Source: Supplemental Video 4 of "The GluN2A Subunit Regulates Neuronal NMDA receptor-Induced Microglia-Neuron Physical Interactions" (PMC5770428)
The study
The authors use two-photon imaging of acute mouse brain slices to examine physical interactions between microglia and neurons when neuronal NMDA receptors are activated, and what controls them.

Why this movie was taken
It compares two durations of NMDA exposure in hippocampal slices (CA1 in the matching figure) from CX3CR1-GFP/+ mice. Green is GFP in microglia (cell bodies and processes); neurons are not labelled. Two slices are shown side by side: left, NMDA (30 µM) for 4 min, then washed out; right, NMDA (30 µM) for 15 min. Both have 5 min of baseline first. An 'NMDA' label is printed in the right panel in the last frame. Frames are maximum projections of z-stacks, about 1 min apart; the clock runs from 00:00 to 00:20 (20 min). Scale bar 20 µm. Tissue layers are not marked in the frames seen, so their positions are unsure; the age of the mice is not stated for this movie.

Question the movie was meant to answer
What do microglial processes do before, during and after NMDA, and does this depend on exposure time or on place in the tissue?

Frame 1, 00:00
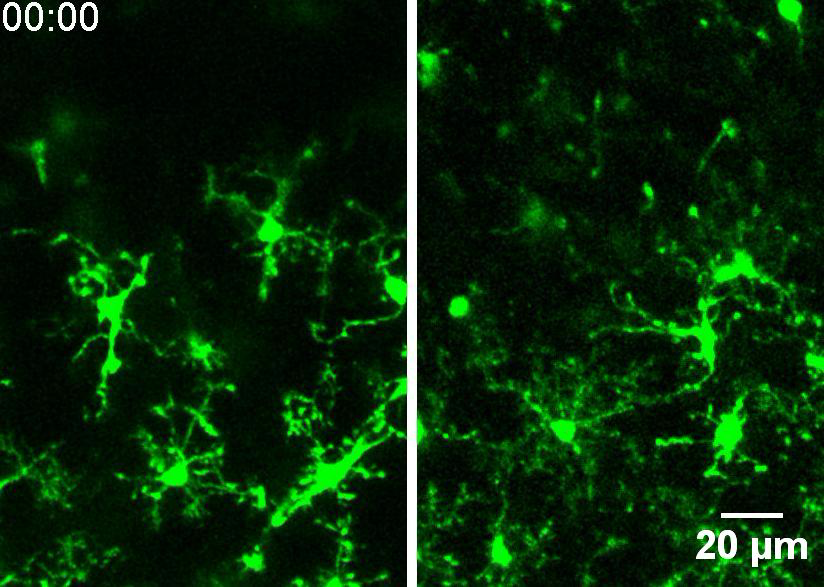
Microglia, the resident immune cells of the brain, are being filmed among hippocampal neurons that carry no label and occupy the dark space between them. GFP made from one Cx3cr1 allele fills each microglial cell, so soma and branches show up together. In other work, microglia survey tissue by continually extending and retracting fine processes while the soma stays put, and P2Y12 receptors steer those processes toward ATP or ADP. Strong NMDA receptor activation lets Na⁺ and Ca²⁺ into neurons and has been reported to trigger ATP release, which could draw processes in. The experiment asks whether 4 or 15 minutes of NMDA changes process behaviour, and whether location matters.

NMDA has not yet been applied, so this is baseline. Most cells in both slices are ramified, with compact somata and branched arbors ending in small tufts or bulbs, as expected of surveying cells, though one frame cannot show motility. The left slice also has an elongated cell with thick, studded trunks, possibly following a capillary, and a looped tangle of process near it. The right slice has finer, denser arbors and one rounded profile without processes, perhaps a slicing-stressed cell. Both slices have a region with few microglial arbors, which may be a different layer. The two slices therefore start out different, and each is best compared with its own baseline.

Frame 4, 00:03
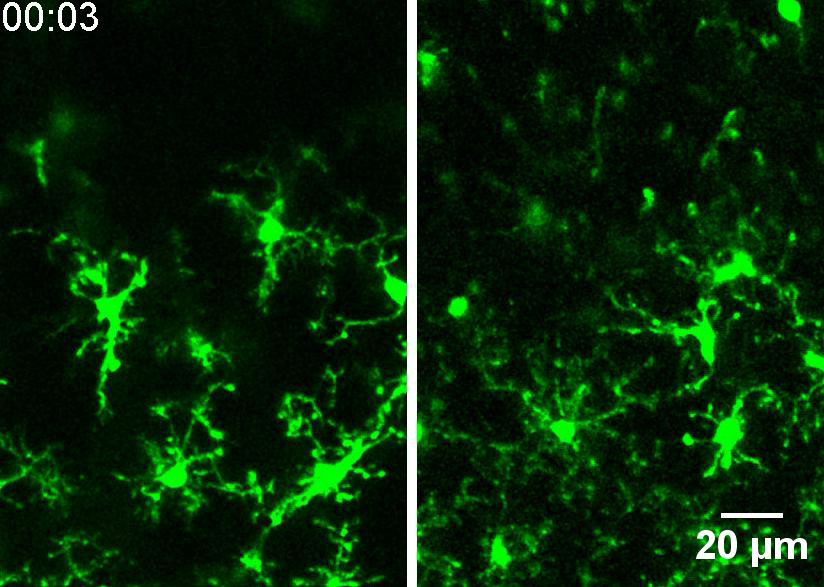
The microglia are surveying their surroundings, still before NMDA: fine processes grow and withdraw within minutes while the somata stay anchored. In the left slice, the thin branch reaching from one cell toward a neighbouring tuft thins and breaks up over three minutes, while short twigs appear along that cell's main trunk. In the right slice, a cell pulls in a side branch until it is a short stalk with a bulbous tip. The long thin process spanning the gap between two other cells becomes thinner and more beaded but can still be followed across most of the gap. Some of these losses could be branches leaving the imaged depth.

Extension and retraction occur side by side with no shared direction, which argues against a common attractant. Actin assembly and disassembly probably drive this remodelling; in other work, surveillance depends on the microglial potassium channel THIK-1 rather than on P2Y12 (PMC5783715). This turnover is the baseline against which any NMDA effect must stand out. The rounded profile still extends no processes, which fits a stressed cell but does not prove it.

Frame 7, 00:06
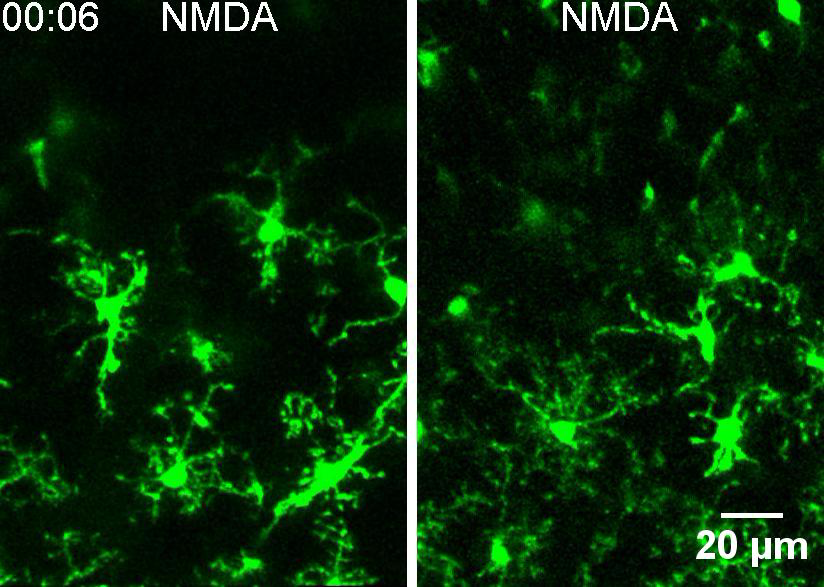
The microglia are still mostly surveying. The NMDA label comes on at 00:05 in both slices, so only about a minute of exposure has passed, and no coordinated outgrowth has begun. NMDA must wash into the chamber and diffuse into the tissue, and any signal from activated neurons must then build up around the processes, so a delay is expected.

Local turnover continues. In the left slice, the tangle beside the elongated cell opens into separate finger-like twigs around a dark centre, perhaps an unlabelled cell body, but this was under way before NMDA. The ramified cell next to it fills in fine twigs on the side facing its outer tuft, while one bulb-tipped branch shortens. In the right slice, the short stalk and bulb noted earlier are withdrawn almost to the soma, and the long process bridging two cells breaks up into a row of beads between two stumps, a loss that was also beginning before NMDA. The neighbouring cell's fine arbor looks slightly fuller.

With gains and losses still mixed and somata fixed, I cannot attribute any change to NMDA yet.

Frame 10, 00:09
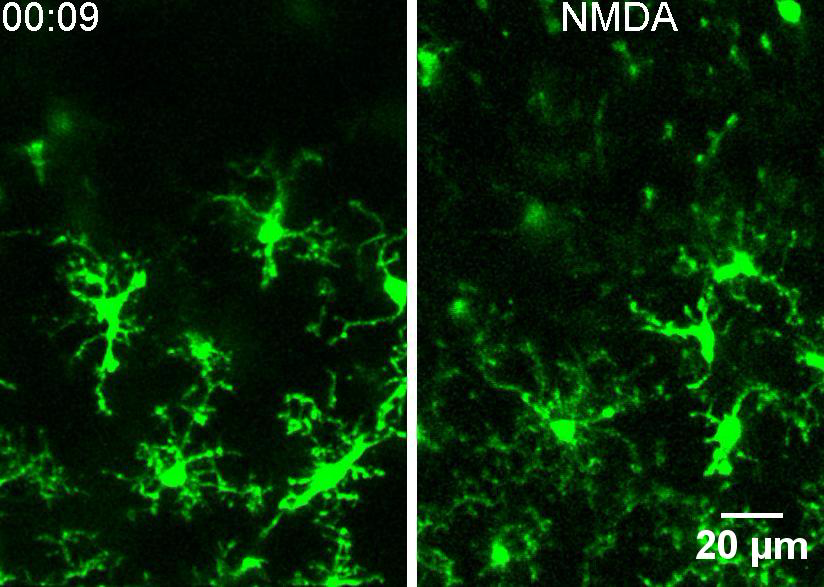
The microglia are still remodelling branch by branch, with no shared outgrowth yet. In the left slice, NMDA exposure has just ended; the label goes off at 00:09, though drug will take time to clear from the tissue. There, the ramified cell's outer branch and the small tuft beyond it become joined by a thin process by 00:08, and the link persists. The cell nearest the sparse region lengthens a curled twig, while the finger-like twigs near the elongated cell partly regroup.

In the right slice, still in NMDA, withdrawal is more obvious: one cell loses its longest side process while a neighbouring branch thickens, another loses a long branch and keeps a swollen remnant, and a third gathers its splayed stubs into a compact mass. Actin rearrangement probably underlies this, perhaps as branches redirect. But the rounded profile also fades, so tissue movement in depth, possibly from NMDA-induced neuronal swelling, may explain some losses. A duration effect cannot show yet, since both slices have had nearly equal exposure.

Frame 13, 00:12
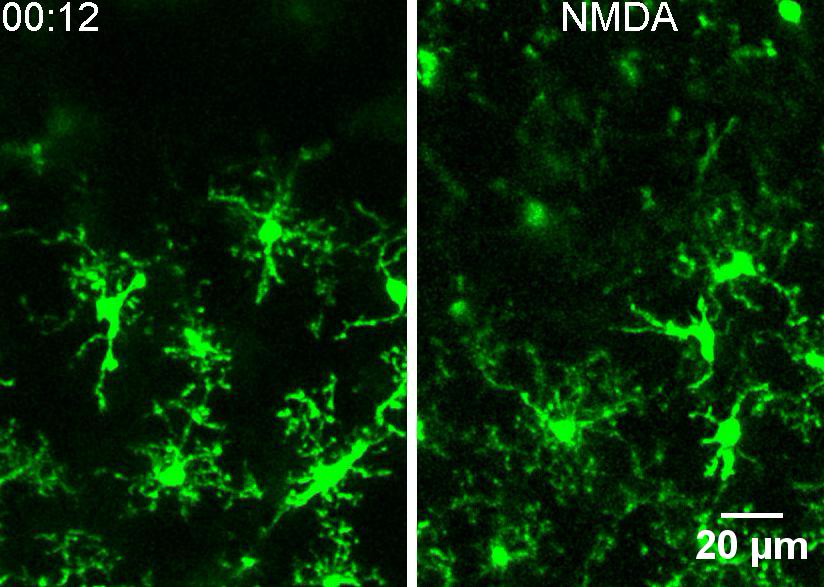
The microglia are starting to shift from balanced surveying toward branching growth, six to seven minutes after NMDA onset and two to three into washout in the left slice. There, from 00:11, several cells put out short, often bulb-tipped twigs: the central tuft becomes bushier, the ramified cell below it fills its outer arbor, and the cell nearest the sparse region gains twigs beside its soma. Separate twig pieces among these cells rise by about a third within three minutes after staying level until now. Somata stay put, so processes are responding without migration.

In the right slice, still in NMDA, growth starts at about the same time but in a different place: the cell bordering the sparse region begins to raise a fan of fine processes into it, from a soma that stays sharp. One thick-armed cell re-extends a thin process by 00:10, and the cell that had gathered its stubs splays them again, so that earlier compaction was reversible. A blurred soma within the sparse region sharpens while the original rounded profile dims, so the tissue is probably also shifting in depth.

In other work, NMDA or glutamate makes nearly all processes extend at once, through NMDA receptors and P2Y12 (PMC5237828). Growth without a common target fits that, though neither ATP nor P2Y12 is measured here. The similar start in both slices suggests a built-in delay rather than an effect of washout.

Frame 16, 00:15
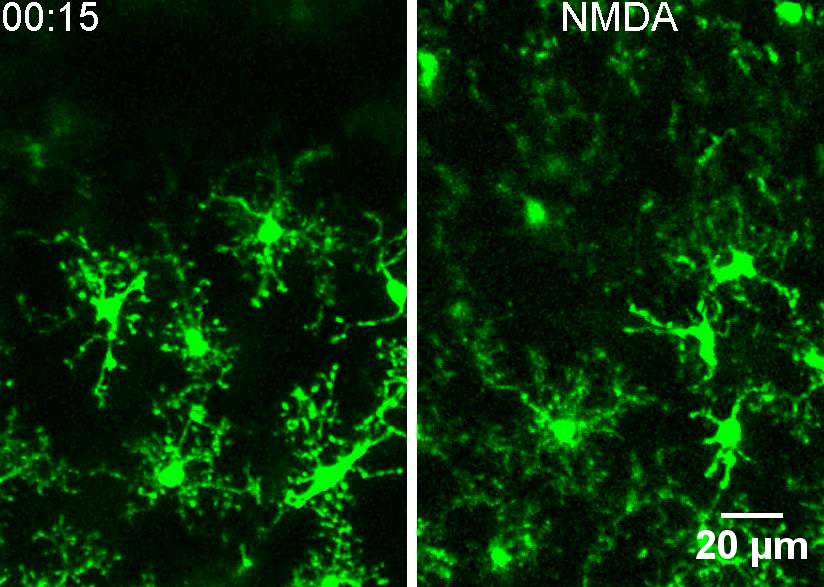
The microglia have moved into clear process outgrowth in the left slice, five to six minutes after the label went off, so the response outlasts the nominal exposure. Between 00:13 and 00:15 most cells there put out fine, bulb-tipped twigs. The central tuft, whose compact bright core now looks like a soma, shows a faint straight process toward the sparse region, while the thick lower branch of the cell nearest that region splits into several bulb-tipped ones. The elongated cell multiplies twigs along its flank and extends a straight side process. Somata stay put and twigs point several ways, suggesting many scattered local cues, plausibly neuronal ATP sensed by P2Y12. The leftmost cell's soma shrinks as the central one brightens, so a small depth shift accompanies growth here too.

In the right slice, after ten minutes in NMDA, the sparse region itself begins to fill. Process pieces there reach about twice their starting number, and some trace partial rings around dark spaces roughly 10–15 µm across, perhaps unlabelled neuronal somata. The bordering cell's fan keeps growing into this region from a soma that stays in focus, which favours real outgrowth. The thick-armed cell mainly shortens its lower process. The original rounded profile continues to fade while a different soma within the sparse region becomes sharp, so depth shift contributes as well.

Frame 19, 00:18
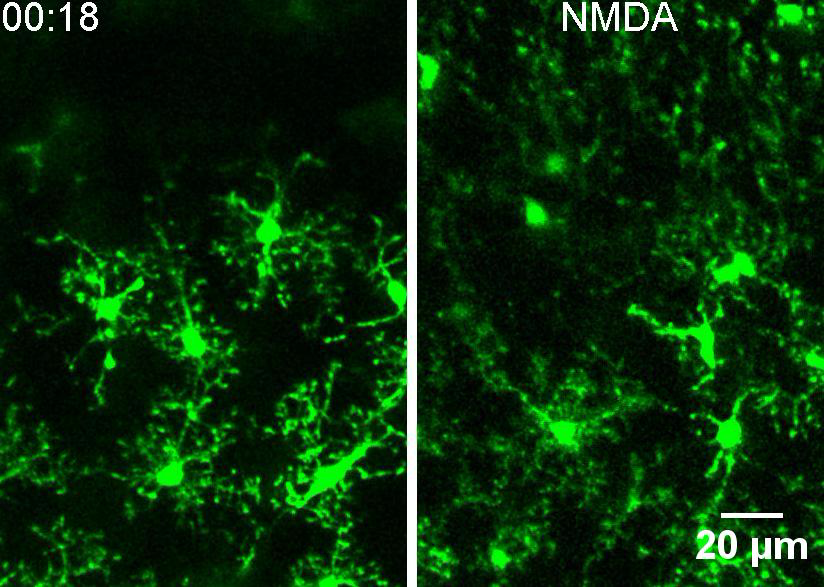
The left-slice microglia add twigs until about 00:17 and then begin rearranging them, so their outgrowth peaks eight minutes after the NMDA label went off. At the peak, separate twig pieces among these cells are nearly double their baseline number. The central cell's straight trunk toward the sparse region is faint at 00:16 and strong by 00:18, confirming that its bright core is a soma. Its soma brightens too, so the trunk may partly have risen into the imaged depth. Processes between it and the ramified cell below form a more continuous bridge. Bulbs around the elongated cell start giving way to finer twigs, while the cell farther out thins its lower branch, leaving an isolated swelling. Beyond the trunk and a few wisps, the sparse region there gains almost nothing.

In the right slice, after 13 minutes in NMDA, growth continues in the formerly sparse region: short process pieces now cover more than twice their baseline area, many running across the region, and the bordering cell keeps its dense fan. They could be processes gathering along unlabelled dendrites or somata. The thick-armed cell loses side twigs while its main arm persists, and the most ramified cell's arbor turns finer without a clear net gain. Another rounded body comes into view beside the soma that sharpened earlier, so depth change is still under way. Responses thus differ by location as well as by slice.

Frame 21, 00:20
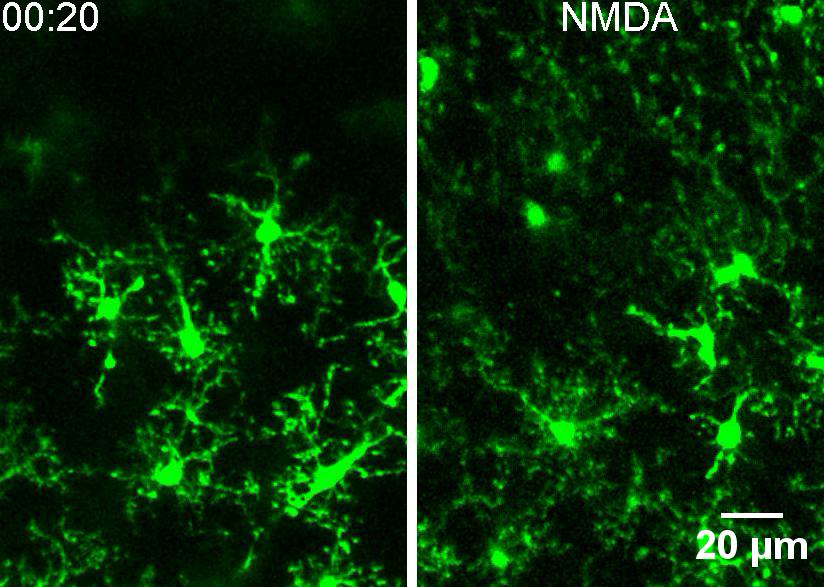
The left-slice microglia are refining the branches they grew, eleven minutes after the NMDA label went off. The central cell's trunk toward the sparse region thickens, and the bridge to the ramified cell below loses bulbs and becomes smoother, thinner branches meeting at a node. Meanwhile the cell nearest the sparse region loses continuity with its outermost tip, and the elongated cell's end forms small loops. Bulbs resolving into branches probably reflects actin-driven consolidation as a fading cue, perhaps ATP, stops recruiting new tips. Arbors have not returned to baseline: bulbs are declining but still about a third more numerous than before NMDA.

In the right slice, at the end of 15 minutes' exposure, processes are still accumulating in the formerly sparse region, now about three times as many pieces as at baseline, mostly about 5 µm long and often aligned across the region. The thick-armed cell keeps its main arm, while the cell below it loses one of its two lower processes. The two bodies that came into view within the sparse region remain, and the original rounded profile is almost gone, so a depth shift accompanies this growth. Brief NMDA is thus followed by lasting outgrowth around the somata but hardly any into the sparse region, whereas longer exposure fills the sparse region with little net gain around the somata outside it. One pair of slices cannot prove that duration causes this.

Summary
Microglia survey neural tissue by extending and retracting actin-based processes from fixed somata. Strong neuronal NMDA receptor activation probably redirects them through released ATP acting on P2Y12, though neither was measured here. From 00:00 to 00:05, cells in both slices gained and lost branches with no shared direction. NMDA arrived at 00:05, and turnover stayed mixed until about 00:10.

In the left slice, where the label went off at 00:09, outgrowth began near 00:11 and peaked at 00:16–00:17, when arbors carried many bulb-tipped twigs and nearly twice the baseline number of separate twig pieces. By 00:20 many bulbs had given way to thinner branches, and the central cell had a stout trunk toward the sparse region.

In the right slice, growth began at about the same time but mainly at and within the sparse region. The bordering cell raised a fan of fine processes, and pieces inside the region roughly tripled by 00:20 and were still rising. Two cells nearby lost side branches, and the most ramified cell stayed finely branched. The original rounded profile faded while two other bodies came into view, so the tissue also shifted in depth, as it did more mildly in the left slice.

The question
The movie answers partly. Before NMDA (00:00), processes turn over in balance. After brief NMDA, left-slice processes grow out mainly during nominal washout (00:12 and 00:15), then rearrange without returning to baseline by 00:20. The left sparse region stays largely empty apart from the central cell's trunk. During longer NMDA, the right sparse region fills with processes (00:15 and 00:20), while net coverage around the somata outside it hardly changes. Location therefore matters, and the sparse-region response is the clearest difference between the two exposures. The movie's legend reports extension in stratum radiatum but not stratum pyramidale after 4 min, and in both after 15 min, so the sparse regions are probably the pyramidal layer. The frames support the contrast in that region but show little net growth outside it in the right slice. There is one slice per condition, the starting arbors differ, and the right label is still on at 00:20, so recovery after long exposure is never seen.

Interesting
1. Left-slice microglia make many bulbs by 00:15 and fewer by 00:20. Bulbs may be transient sensing tips that mature or retract as the cue fades. I am confident of the change and unsure of the cause. Faster imaging of an actin reporter with an ATP sensor, with and without P2Y12 block, would test this.

2. Right-slice process pieces multiply in the sparse region, some outlining dark spaces the size of neuronal somata and many running across the region. Microglia may be sending processes along unlabelled somata and dendrites, or swelling may bring new tissue into view. Confidence in real outgrowth is moderate: the bordering cell's soma stays in focus while its fan grows. Another CA1 slice in the same study fills a similar sparse band during 15 minutes of NMDA, while a slice with GluN2A blocked does not. Labelled neurons, fixed depth landmarks and tracing through full stacks would settle it.

3. The central left cell changes from a compact tuft to a soma with one dominant trunk toward the sparse region. It may be polarising toward a local source, or rising into the imaged depth. Confidence is moderate for the shape change and low for attraction. Depth-resolved tracking and local ATP uncaging or apyrase would test it.

